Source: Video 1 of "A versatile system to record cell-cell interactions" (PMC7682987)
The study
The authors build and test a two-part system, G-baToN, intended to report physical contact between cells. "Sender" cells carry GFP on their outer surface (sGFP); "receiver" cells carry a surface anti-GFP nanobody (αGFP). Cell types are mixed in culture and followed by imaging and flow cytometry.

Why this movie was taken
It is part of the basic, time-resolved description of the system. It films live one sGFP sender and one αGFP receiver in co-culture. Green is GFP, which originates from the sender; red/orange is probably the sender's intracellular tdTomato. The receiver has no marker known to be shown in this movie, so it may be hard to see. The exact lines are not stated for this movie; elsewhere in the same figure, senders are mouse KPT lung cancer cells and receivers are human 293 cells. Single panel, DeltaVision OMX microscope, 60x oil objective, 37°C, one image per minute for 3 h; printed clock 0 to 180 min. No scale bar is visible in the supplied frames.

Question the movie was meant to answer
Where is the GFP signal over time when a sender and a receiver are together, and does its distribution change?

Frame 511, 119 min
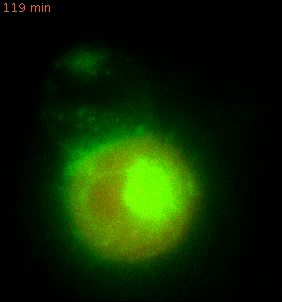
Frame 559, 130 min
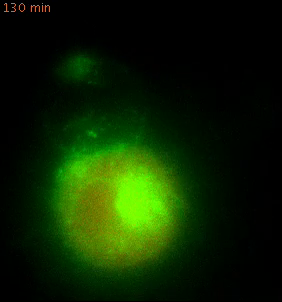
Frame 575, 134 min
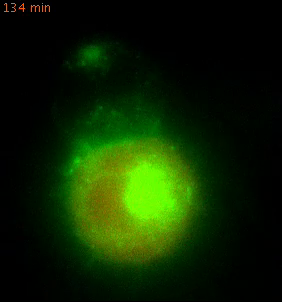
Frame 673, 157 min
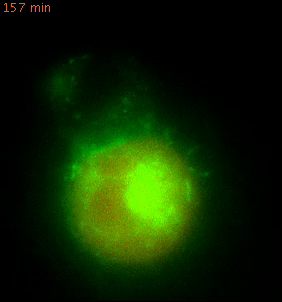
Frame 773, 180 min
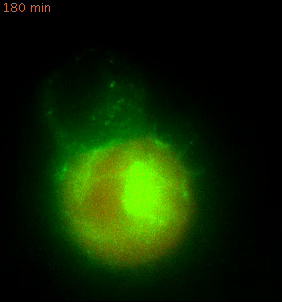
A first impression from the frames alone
Receiver's interior turns in one direction while its anchored edge at the contact stays in place. Seen: after 134 min the far patch swings to one flank. The GFP-poor area goes from parallel to the contact to nearly perpendicular by 170-180 min, and the contact-side pool climbs the opposite flank. The sender's nucleus and store keep their arrangement, so stage rotation cannot explain it. The straight edge of the receiver's haze rises from the same contact corner where a line and spike stood at 58-62 min, and it stays roughly there during the turn. Inference: a fixed edge with a turning interior favours rotation of the nucleus with its endosomes inside a tethered cell over rolling of the whole cell. Established: nuclei can rotate in cultured cells through microtubule motors and actin flow. A one-sided pull from the contact would be a new reason for it here.

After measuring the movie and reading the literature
GFP patch swings around inside the touched cell
In the single cell filmed (1 of 1), a cluster of taken-up GFP swung about 100 degrees around the cell in roughly 35 minutes while the outline and the contact with the donor cell stayed nearly still, but one unlabelled cell seen in one plane cannot show whether its nucleus turned, its organelles moved, or the whole cell rolled.

The tests that would decide this (a nuclear label, a mark on the receiver's surface, a z-stack, more pairs) cannot be run: this is one event in one cell, and the paper has no other movie.

The receiver, having taken up GFP, shows from about 110 min a bright patch at its far pole, a dark area in the middle and a GFP-rich pool by the contact. The first reader saw this interior turn while the contact edge stayed still, and inferred rotation of nucleus and endosomes in a tethered cell, perhaps pulled from the contact.

The movement is real. With the movie aligned on the sender, the patch travels about 99° counter-clockwise between roughly 131 and 167 min (91-108° depending on the assumed centre) and stops. The tracker reads imposed turns to within about 2°. The contact face keeps its angle to within a few degrees, and the outline is nearly constant apart from poor fits at 160-164 min.

Several measurements go against the simple version. The patch drifted the other way from 118 to 132 min, and a quarter of the turn is one abrupt step at 133-136 min, when the sender itself turns 6-9° and the receiver's right edge shifts. The patch side turns about 90-100° but the pool side only 36-65°; the same measure reads imposed rigid turns correctly. The patch earlier moved from centre to rim and later lost about 70% of its signal, so part of the motion is probably in depth.

The interpretation cannot be decided. A rolling round cell keeps its outline and contact chord, so a still edge does not demonstrate a tether, and no surface mark lasted long enough to test it. The dark area is known only by its bright borders. I favour internal reorganisation (about 50%), because of the unequal angles, over rolling (about 40%); a rigid turn about a tilted axis could also give unequal angles. A pull from the contact has no direct evidence.

The authors used the movie to show transfer and uptake; Figure 1e shows the end positions without comment, and its two supplements add nothing on this. Intracellular rotation is well described: Caco-2 nuclei and cytoplasm circulate at about 50° per hour, and single MDCK cells turn nuclei or whole cells in either direction. Immune cells reorient after contact, but toward it. This is one unreplicated example of a known kind of behaviour.

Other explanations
The first three entries plus focus share 100%.
1. Whole-cell rolling or tumbling against the contact, about 40%. For: a round, freshly seeded cell keeps its outline and contact chord while its surface slides; the sender steps 6-9° at the onset; reverse drift at 118-132 min, the centre-to-rim path at 100-112 min and later fading. Against: unequal patch and pool angles, if the turn was in plane. The 'tethered edge' does not exclude it: no fixed surface mark could be followed.
2. Endosome cluster or centrosome migrating round a nucleus that does not turn, about 30%. For: unequal angles, and the patch fades at the end. Against: the pool turns too, in the same direction.
3. Nuclear rotation proper, about 20%. For: the dark area tilts with the patch by eye. Against: it is defined only by its GFP-rich borders, so moving borders alone would tilt it.
4. Focus or changing optical section as the main cause, about 10%. For: single-plane imaging and fading. Against: mostly smooth travel over 30 min and constant sender sharpness.
5. Stage rotation, drift or splicing, under 1%: the sender turns only 6-9° and there are 181 regular time points.
6. One-sided pull from the contact as the cause (within 2 or 3), about 5%: nothing here measures force and there is no control movie.

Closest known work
Nearest, opened in passages: PMC12387757 (eLife 2025, isolated Caco-2 cells). Same: nucleus and cytoplasm circulate inside a cell; rotation resumes in two-cell colonies. Differs: spread cells, always clockwise, about 50°/h against about 120-140°/h here, lasting hours, tracked on nuclear texture, driven by dorsal actomyosin; the dorsal membrane also rotates. It cites nuclear rotation in fibroblasts and melanophores, and single MDCK cells in 3D culture where nuclei AND whole cells rotated either way, so interior and whole-cell turning are hard to tell apart without labels.
PMC3708132 (passages opened; review of T-cell centrosome polarisation). Same: contact reorients the interior of small round cells. Differs: there the centrosome moves TO the contact; here the cluster goes from the far pole to one flank.
PMC4448150 (abstract only): T-cell granules cluster round a moving centrosome after contact.
Left as new: one brief, about 100° swing in one receiver of a synthetic contact reporter. None of the ten searches returned that, but several returned mostly unrelated papers.

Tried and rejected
Ellipse fit to the GFP-poor area: jumped between 1° and 174°, not used. Rim-puncta kymograph as a surface marker: dominated by the patch, no persistent rim spot to separate rolling from internal turning. Stepwise receiver cross-correlation: 44-62° net from 100 min, about 69-75° from 132 to 180 min; mixes patch and pool and depends on the centre. Right-edge tracking: noisy, read only as a rough position. Worry that fixed contact glow alone explained the smaller pool turn: not supported, the border measure read imposed rigid turns correctly with an earlier glow added; a rigid turn about a tilted axis was not modelled. Stage rotation, drift and splicing: rejected.

